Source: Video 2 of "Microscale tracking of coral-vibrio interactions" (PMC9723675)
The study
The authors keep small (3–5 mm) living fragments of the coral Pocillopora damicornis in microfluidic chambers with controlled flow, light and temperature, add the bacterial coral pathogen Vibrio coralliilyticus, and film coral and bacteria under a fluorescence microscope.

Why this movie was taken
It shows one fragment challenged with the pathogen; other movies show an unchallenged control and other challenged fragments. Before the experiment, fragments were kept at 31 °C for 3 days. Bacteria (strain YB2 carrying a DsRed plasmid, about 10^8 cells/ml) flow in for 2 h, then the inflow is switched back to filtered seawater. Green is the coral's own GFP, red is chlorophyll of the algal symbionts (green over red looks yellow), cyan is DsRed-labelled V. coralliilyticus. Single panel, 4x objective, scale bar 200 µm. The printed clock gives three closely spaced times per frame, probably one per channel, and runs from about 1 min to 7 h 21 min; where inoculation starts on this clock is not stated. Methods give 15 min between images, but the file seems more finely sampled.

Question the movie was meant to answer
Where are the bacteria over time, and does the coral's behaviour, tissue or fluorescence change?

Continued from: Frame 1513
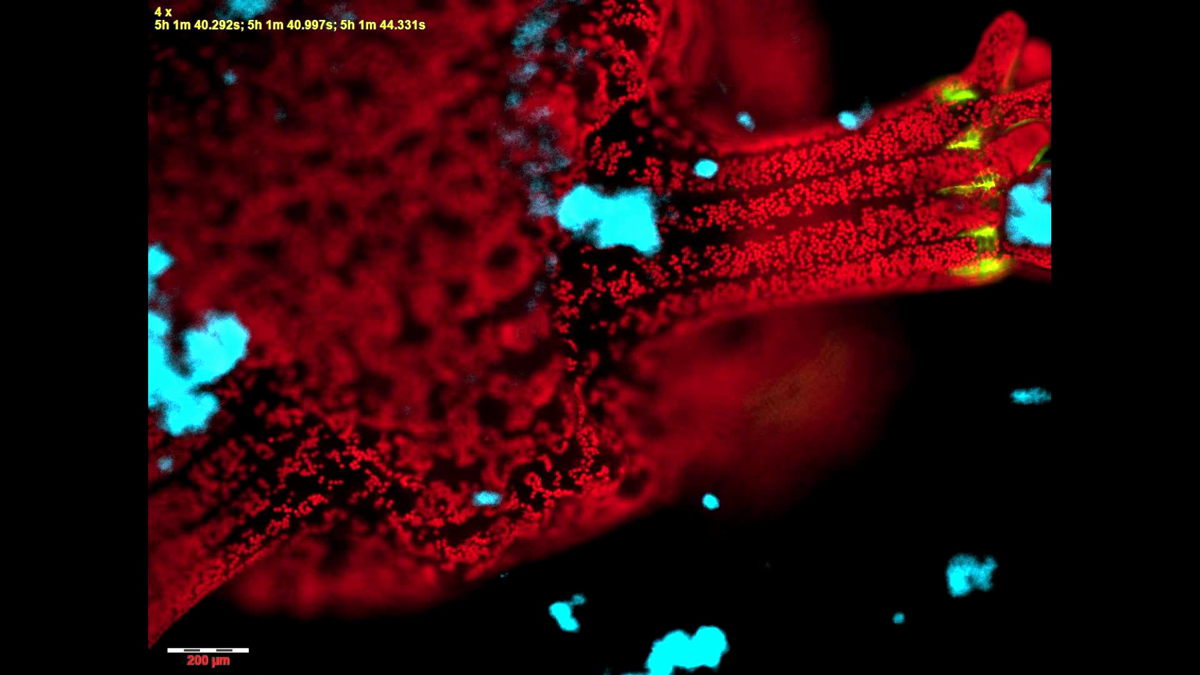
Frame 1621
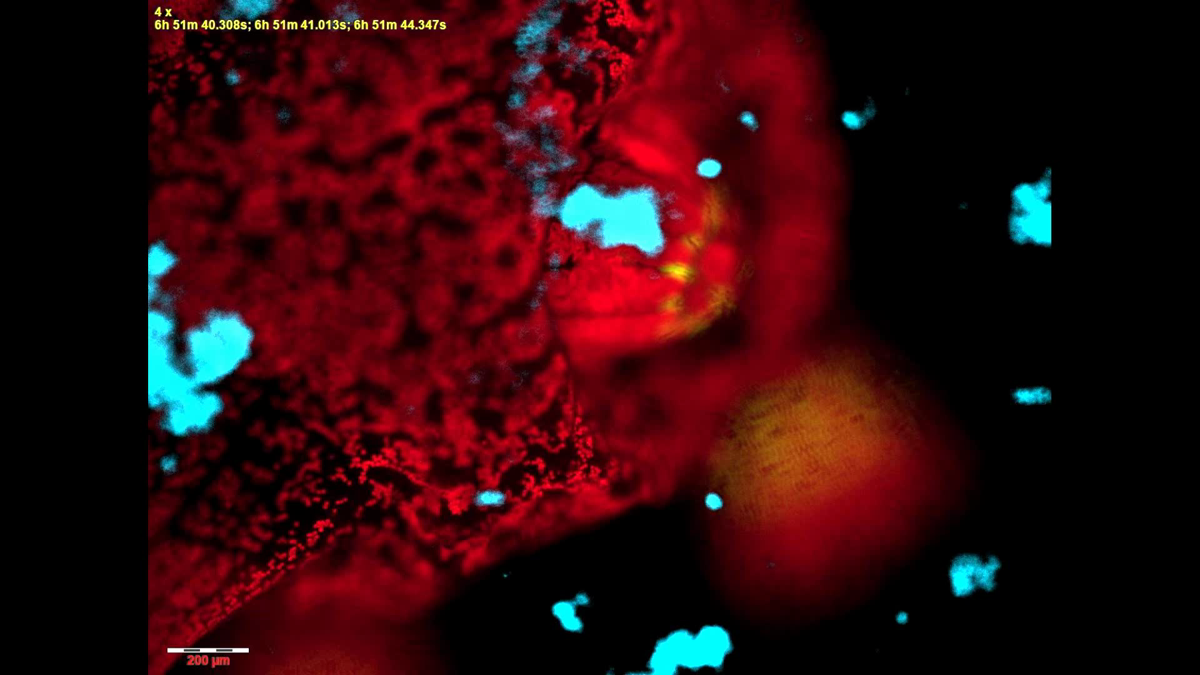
The side polyp stays at least partly inflated for about an hour and a half, then withdraws sharply, so its retractor muscles still contract strongly near the end of the record. It is longest at 5h11 and swings away from the lower polyp by 5h31. At 5h41 it shortens by roughly 400 µm with its tentacles still plump, then recovers and reaches the outer V. coralliilyticus load again by 6h31. By 6h51 its GFP-rich tentacle bases have dropped roughly 600 µm and bunched, its symbionts are densely packed, and the gaps at its base have closed, again favouring stretching over bleaching.

The lower polyp bends in and out of view, contracts to a low dome at 6h01 and is out again by 6h11. The third polyp withdraws from view at 5h41–5h51 and swells at 6h11 and 6h31; at 6h51 it is large and bright as the side polyp collapses. These differing schedules favour mostly local control.

The large bacterial masses stay fixed, so no new contact explains the withdrawal. The groove trail gains cover by about a fifth, with more DsRed specks at its lower end. Tissue brightness is steady through this interval, so slow growth is more likely than an imaging effect. No lesion is visible.

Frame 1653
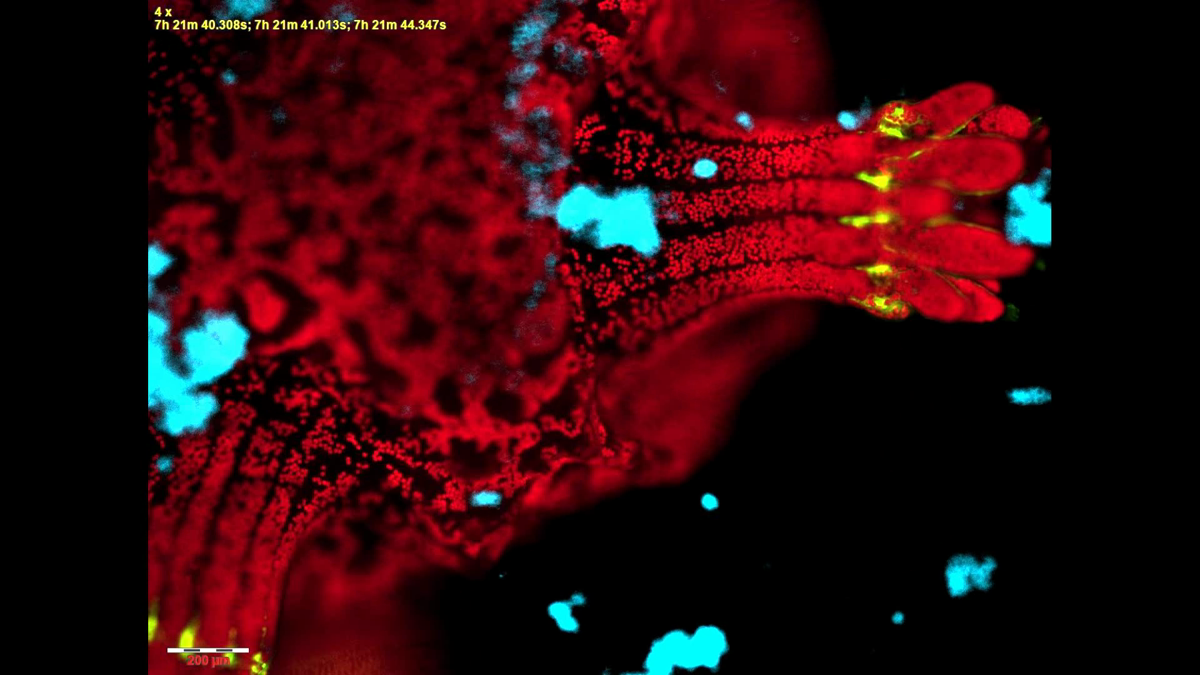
The side polyp reverses its withdrawal within 10 min, so the late collapse was again temporary and its contractile and inflation systems still work near the end of the record. Its tentacles are plump by 7h01, before the column is fully out; its GFP-rich tentacle bases then keep advancing, about 450 µm in all, until the tentacles meet the outer V. coralliilyticus load at 7h21. Gaps reopen around its base as symbionts spread into rows, again fitting stretching.

The lower polyp swings back into view, while the third shrinks and its GFP fades from view by 7h21. This opposite timing could reflect gastric fluid shifting between connected polyps, although independent cycles remain plausible.

The large bacterial masses stay fixed as the column slides past, and the groove trail changes little in this half hour. So far, the coral has cleared most visible bacteria from its surface without visible tissue loss, lesion or lost GFP. The coenosarc's chlorophyll signal has returned to its level after the flush, about 60% of the starting value; nearly all of that shortfall arose during inoculation, and its cause is open. The groove trail has grown since it first appeared, so infection there cannot be excluded, and later disease is untested.

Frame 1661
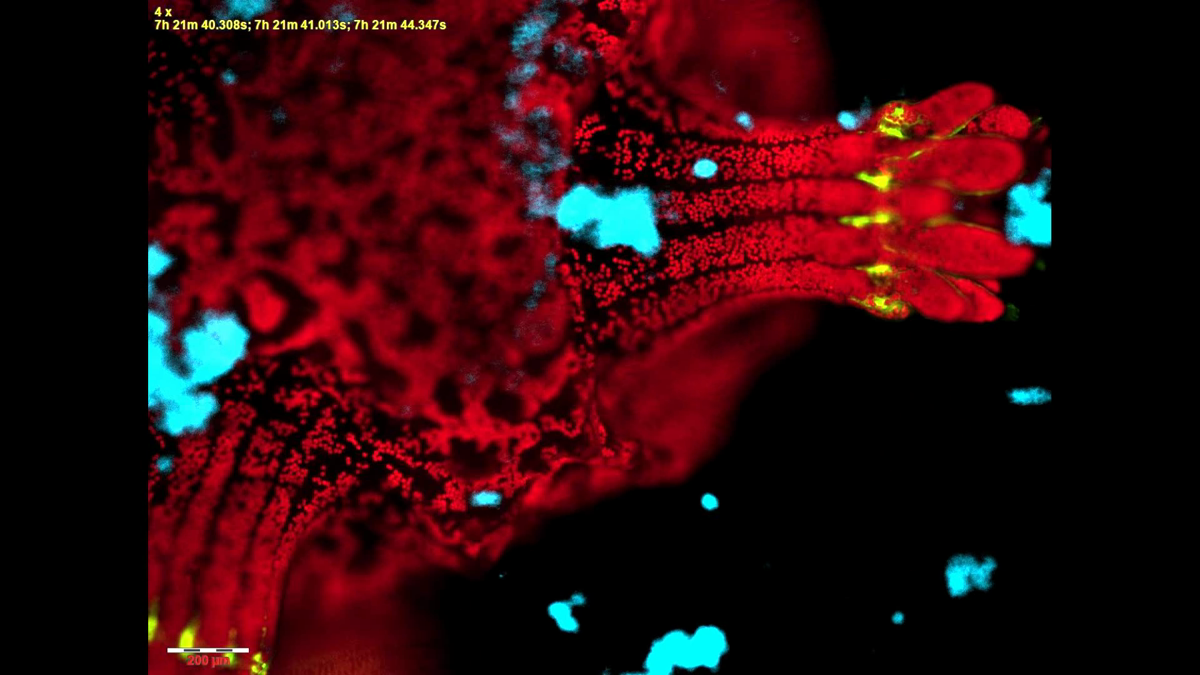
The coral and the bacteria show no change here because the clock has not advanced: the 7h21 exposure is still being held on screen. It therefore says nothing about whether the polyps had gone still or whether V. coralliilyticus had stopped growing.

The state it preserves is the one already described: the side polyp is inflated with plump tentacles meeting its expelled load, the lower polyp is extended, symbiont-filled tissue is continuous, and GFP persists at the tentacle bases. The dense DsRed masses and the fainter groove trail also remain, so visible clearance of the coral's surface was extensive but bacteria persist close to it. Whether any of those along the groove lie within the tissue cannot be settled from this flat view.

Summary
This coral handled V. coralliilyticus mainly by gathering it at polyp mouths, probably in mucus carried by cilia, and expelling it, as in other daytime challenges of this species (PMC6462045). DsRed-bright clumps and strands appeared at the mouths by 11–21 min. The side polyp emptied and refilled its mouth repeatedly until about 121 min, building a load outside. The seawater cleared between 2h01 and 2h11, fitting the switch to clean water; the coenosarc patches vanished by 2h31, and the side polyp's load was free by 3h01. Both main polyps then inflated, and later withdrew and re-extended to the end, so muscles and gastric filling kept working. From 6h51 the side polyp withdrew every 50–100 min, usually recovering within 10–20 min; the lower polyp often cycled about hourly. Symbionts spread into rows as columns lengthened and repacked on contraction, so these gaps were stretching, not bleaching. The large bacterial masses stayed fixed, probably on the chamber. A faint DsRed trail appeared beside the side polyp by 16h01 and grew to the end, from under 1% to about a third of the groove area measured. The clock restarts after 20h01, probably with only a short gap.

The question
Location is clear in outline: bacteria fill the water and concentrate at the mouths (11–121 min), leave most tissue by 2h31, and persist as fixed masses plus the growing groove trail (16h01 to the final 7h31). Behaviour changes: polyps are compact during inoculation, expand from 3h01, then cycle. In the unchallenged control, the main polyp was extended in nearly every 15 min image, with one full withdrawal in about 14.5 h, so both the early compactness and the frequent withdrawals differ from it; one fragment each cannot prove the pathogen caused them. Fluorescence changes too. The coenosarc's chlorophyll signal fell to about 40% of its start during inoculation, rose only about 13% at the flush, and settled near 60%; the control's signal was steady. It then dropped evenly at 11h41, faded to about half, and recovered between 4h01 and 4h31 on the second clock. That later dip left the symbiont pattern, GFP and DsRed clumps intact, so a change in chamber light or exposure is likelier than bleaching. No lesion, tissue loss or lost GFP is visible. The flat view cannot show whether groove bacteria are inside tissue, and later disease is untested.

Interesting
First, the side polyp's mouth emptied in pulses as its outer load grew. This could mean that mouths export mucus-bound pathogens for the whole surface. Export is fairly sure, the mucus carrier less so. Test with a mucus stain, inert beads and faster imaging.

Second, the groove trail grew hours after visible clearance, in the furrow where bacteria had gathered during inoculation, and some specks looked ring-like. It could be regrowth from a few survivors, early colonisation of tissue, or growth on the chamber. The increase is sure; its cause and depth are not. Test with confocal stacks, a growth reporter, and sectioning with DsRed or in situ labelling.

Third, neighbouring polyps withdrew at similar intervals but drifted in and out of step: together at 8h01, and on the second clock at 0h41, 1h51 and 3h01, yet opposite at 11h01 and, second clock, 4h21. The last image (7h31) has the lower polyp drawn in and the side polyp out. Local pacemakers with weak or no coupling fit this. The cycling is sure, the coupling uncertain. Test by correlating polyp length in finely sampled control and challenged fragments, then cutting the coenosarc or tracking dye between gastric cavities.

